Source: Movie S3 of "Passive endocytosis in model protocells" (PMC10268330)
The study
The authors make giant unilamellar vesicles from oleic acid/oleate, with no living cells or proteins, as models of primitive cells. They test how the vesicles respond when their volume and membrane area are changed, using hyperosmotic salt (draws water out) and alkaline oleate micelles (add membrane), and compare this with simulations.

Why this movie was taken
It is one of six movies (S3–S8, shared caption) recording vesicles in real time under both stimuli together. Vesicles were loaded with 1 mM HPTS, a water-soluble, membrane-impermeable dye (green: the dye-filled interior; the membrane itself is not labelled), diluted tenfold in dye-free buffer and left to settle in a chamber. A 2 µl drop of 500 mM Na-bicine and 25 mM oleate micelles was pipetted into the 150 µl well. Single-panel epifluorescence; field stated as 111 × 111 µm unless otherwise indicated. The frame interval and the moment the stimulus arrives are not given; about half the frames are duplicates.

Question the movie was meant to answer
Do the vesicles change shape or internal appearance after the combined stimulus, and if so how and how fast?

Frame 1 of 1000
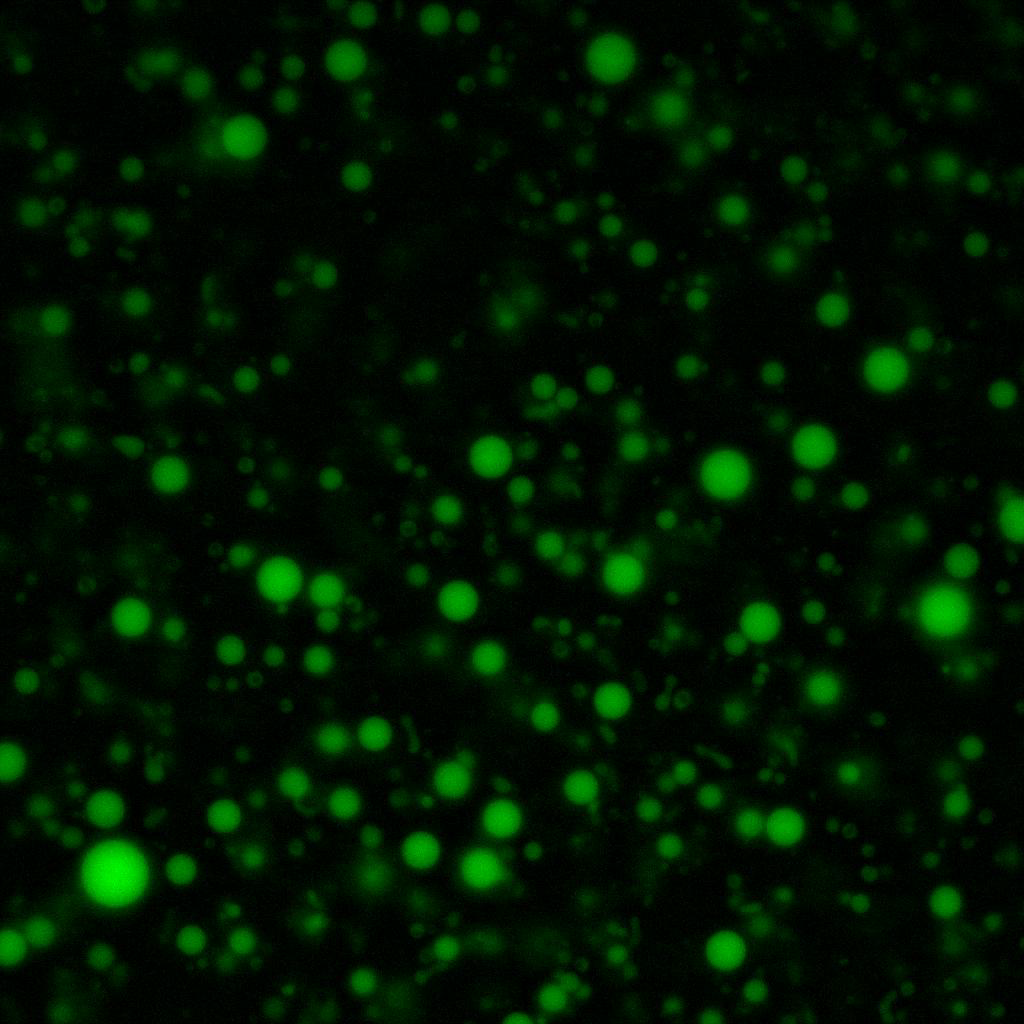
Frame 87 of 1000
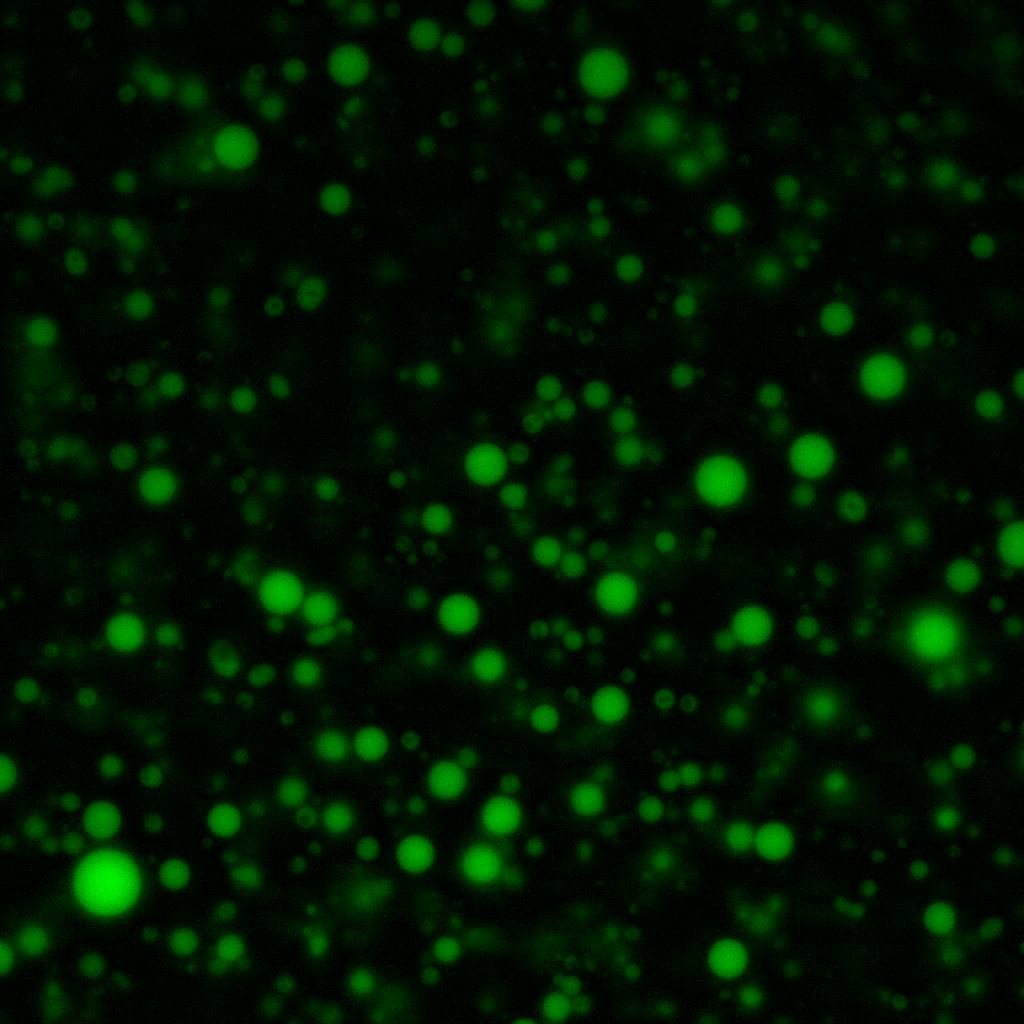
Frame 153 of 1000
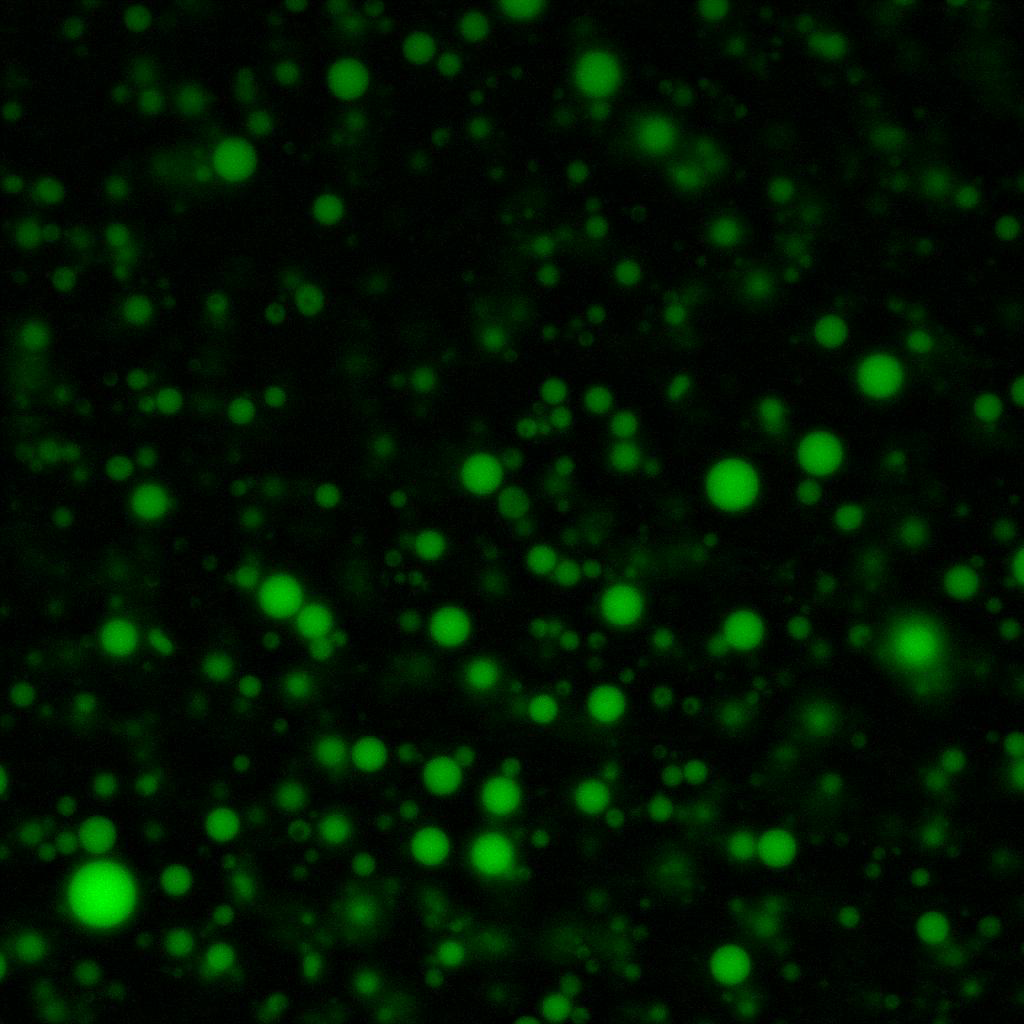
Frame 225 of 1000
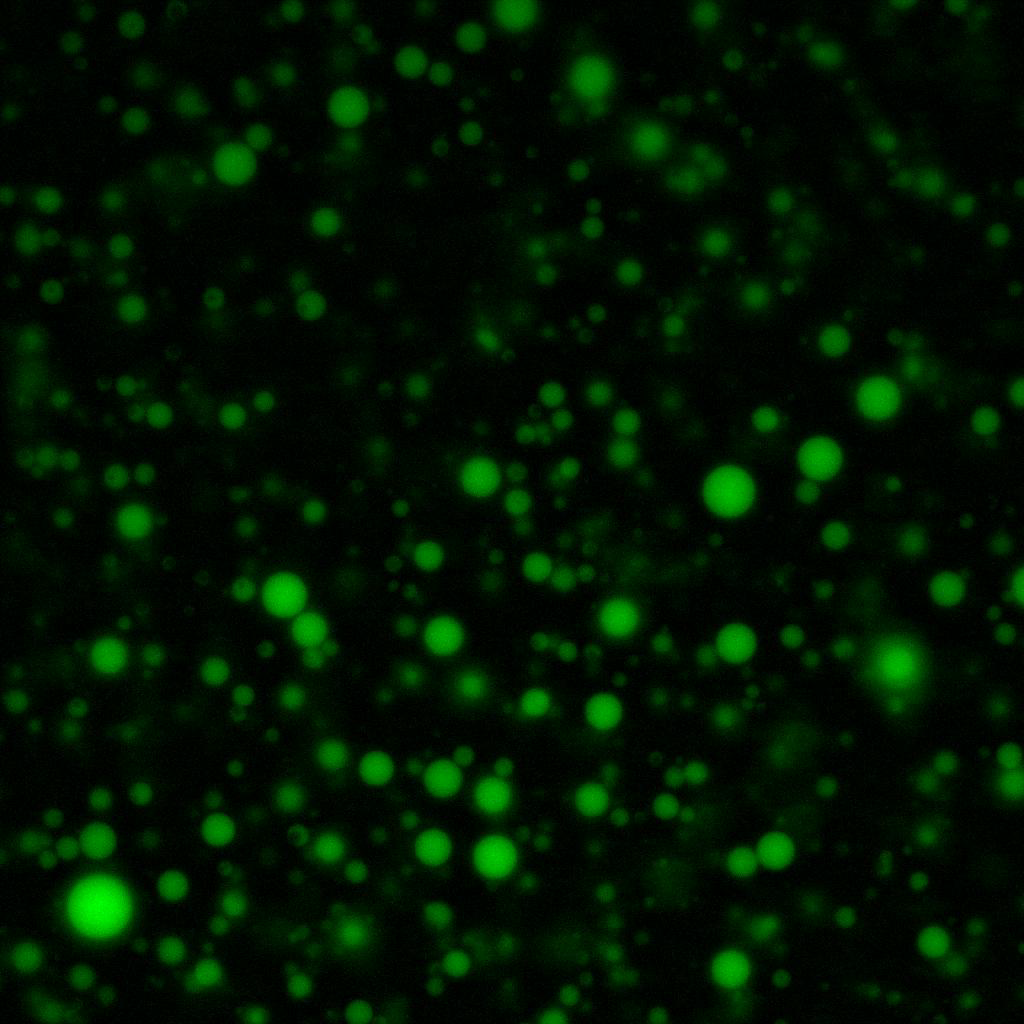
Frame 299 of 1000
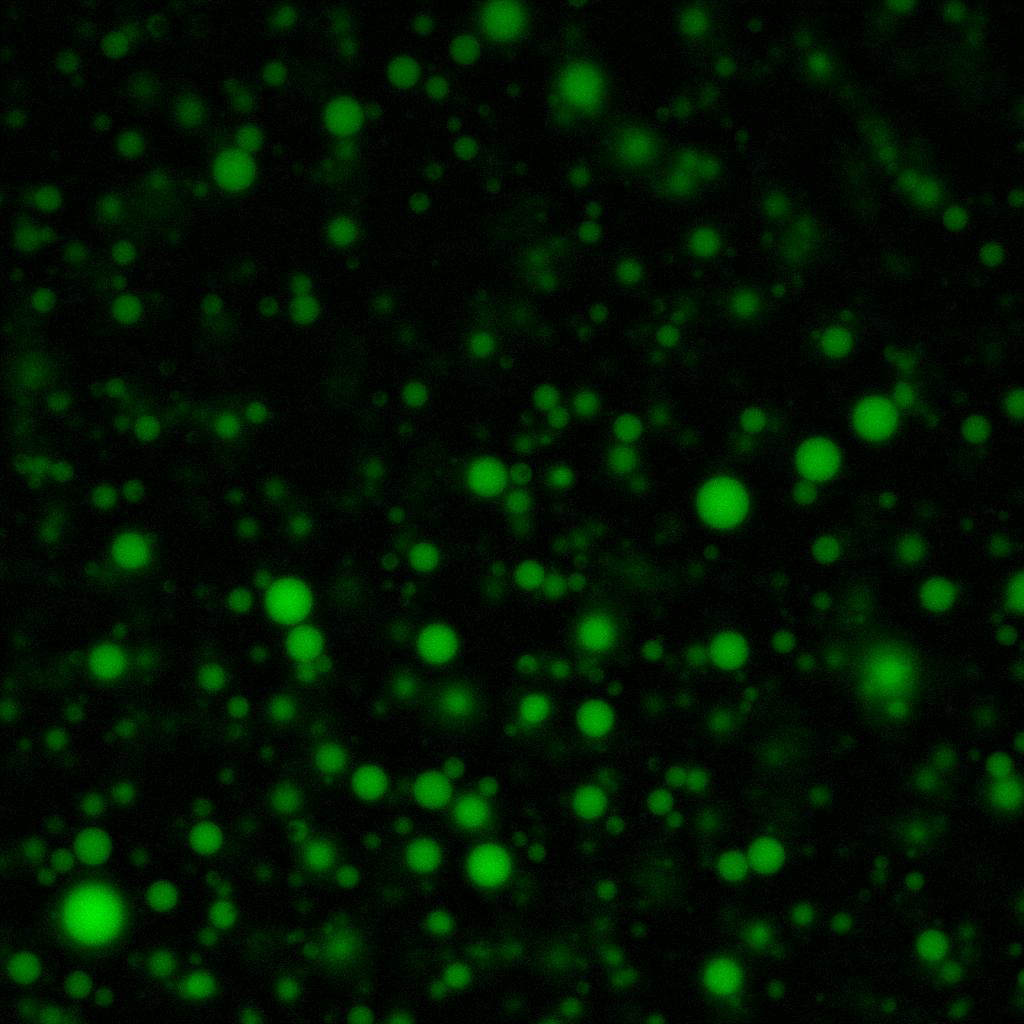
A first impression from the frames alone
Rod dimensions fit prolates with about one-tenth volume loss, and the final 'filled' spheres could hide a half-micron pocket. Seen (note measurements): spheres of about 2.4 µm become rods of about 3.1–3.3 × 1.8 µm, then return to round outlines, one at about 2.4 µm. Inference from geometry: a capsule of 3.2 × 1.8 µm has the same area as a 2.4 µm sphere and about 9% less volume, so water loss alone could make it. A flat ellipsoid of those dimensions seen edge-on would have about one-third more volume than the sphere, which is hard to reconcile with a hyperosmotic stimulus, so the prolate reading gains support. At that area and volume, a stomatocyte would be about 2.3 µm wide with a pocket of about 0.5 µm, easily masked by dye above and below it. Re-rounding therefore does not show recovery to a full sphere.

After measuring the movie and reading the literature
Rods are real; volume loss stays undetermined
Three small dye-filled fatty-acid bubbles stretch into rods and become round again, but their outlines do not fix how much water they lost, and a half-micrometre hidden pocket could be present without being seen, though none was found.

Some things the claim needs could not be tested: the depth of the rods, a membrane label, and a pocket search with power at half a micrometre. One test went against it: constant area fails for a strictly axisymmetric rod in one of the two vesicles that could be sized.

What is seen is solid. Three of three vesicles matching the description in Movie S3 stretch into rods and become round again, with the sizes the first reader quoted as half-maximum outlines. Dye is retained from sphere to rod in R1 and R2.

The geometry is less secure. A dye-filled sphere is thin at its rim, so its half-maximum outline lies inside the membrane: 2.65 µm reads as about 2.3 µm in simulation. After matching simulated blurred shapes, the spheres are about 2.55-2.74 µm. An axisymmetric rod then holds 86-90% of the volume at 97-98% of the area in R2, close to the claim, but 70-82% of the volume at 84-93% of the area in R1, which water loss alone cannot produce. A body 2.5 µm deep in the unseen direction keeps volume within about 8% of the sphere. A full edge-on ellipsoidal disc needs 27-46% more volume, and R1 shortens at nearly constant width; both support the reader in rejecting that disc. The outline does not measure a one-tenth loss.

In two of three vesicles (R1, R2) a dim outward bud fills, widens to a pear and becomes the rod, so the sphere's area was not the whole membrane. R3 was too blurred to judge. Bud opening and fusion cannot be told apart. This is not general: of three S4 examples shown with a round start, one looks bud-first and two do not. The cause is untested. The authors themselves allow up to a twofold area gain.

The masking claim stands as optics: an added 0.54 µm pocket was hardly different from the null, 0.8 µm was borderline and about 1 µm mostly detected; real voids gave roughly ten times the null. Some neighbouring vesicles gave larger residuals, so the null varies. A pocket was found in none of three. Re-rounding proves neither recovery nor a pocket; polymersome prolates can re-inflate to spheres.

Rod-to-round events recur in S4 and S5 (11 and 16 automatic flags). The source paper already reports elongation, stomatocyte and sphere and simulates the shapes (Fig. 5). What is left as new is small: bud opening before the rod in two vesicles, and a pocket detection limit. The observation is real and the interpretation only partly supported.

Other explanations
(a) Axisymmetric prolate with about one-tenth water loss at fixed area (the reader): fits R2, fails R1 (1 of 2 sized); ignores the absorbed bud and added membrane; about 30%. (b) Slightly flattened, triaxial rod with little water loss, extra area from the bud: fits 2 of 2 but with a freely chosen third axis, so it is permitted, not shown; about 35%. The rest is mixtures, tilt and micelle-added area. (c) Edge-on oblate disc: about one-third more volume and area; R1 also shortens 3.64 to 3.09 µm while its width stays 1.75-1.94, unlike a tilting rigid disc; about 5%. A flattened biconcave disc with added membrane was not modelled. (d) True recovery to a full sphere, known in polymersomes: not excluded; about 30% for at least one of three. Outer diameter after rounding is close to that before in R1 and R2, which suits recovery; the 2.6% narrowing that a half-micron pocket at fixed area predicts is below the scatter (0.05-0.1 µm). Against it, S4 and S5 rods often end with voids. (e) Rotation or defocus: contributes for R1 after frame 180; R3's lasting in-focus round outline argues against it there, and a 1.85 µm rod end-on is too narrow for a round view of about 2.6 µm. (f) Fusion of two touching vesicles instead of bud opening: cannot be told apart without a membrane label; R1's bud co-moves from frame 1.

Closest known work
Nearest opened: PMC10268330 (source): same elongation-to-stomatocyte-to-sphere route; differs in having no size-based volume inference. PMC5007325 (opened by keyword): deflating polymersomes become prolates that re-inflate to spheres, or discs and stomatocytes, classified by reduced volume and area difference; different membrane and much slower. PMC6096984 (opened by keyword; only the abstract matched): light-triggered buds on giant vesicles can be retracted; different trigger, no rod seen in the passage read. PMC10859933: found in a check, not opened. Left as new: only that in 2 of 3 oleate vesicles here an outward bud opens before the rod, and a detection limit of about 0.8-1 µm for pockets in such images.

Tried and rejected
Against my reading: R2 alone fits the reader's one-tenth loss well; two of three S4 examples with a round start show no clear bud; R3's dye signal is not constant; some untreated-looking 2.1-2.7 µm neighbours have residuals of -0.047 to -0.080, as large as 0.8-1.0 µm injected pockets, so the null varies between vesicles; capsule and ellipsoid fits are nearly equal in residual. Rejected approaches: brightness as a depth gauge (with conserved dye and the same outline, mean projected signal is fixed); direct pocket search (no power at 0.54 µm); late frames of R1 and R2 (tracker jumps to larger neighbours by about frames 451 and 325); S4/S5 volume ratios printed in a check (0.38-1.75, half-max, uncorrected, often hollow objects). Neighbours in a check were selected as surviving round tracks, so they cannot prove absence of osmotic loss. First segmentation returned nothing. Searches 33 and 36 gave no closer paper.

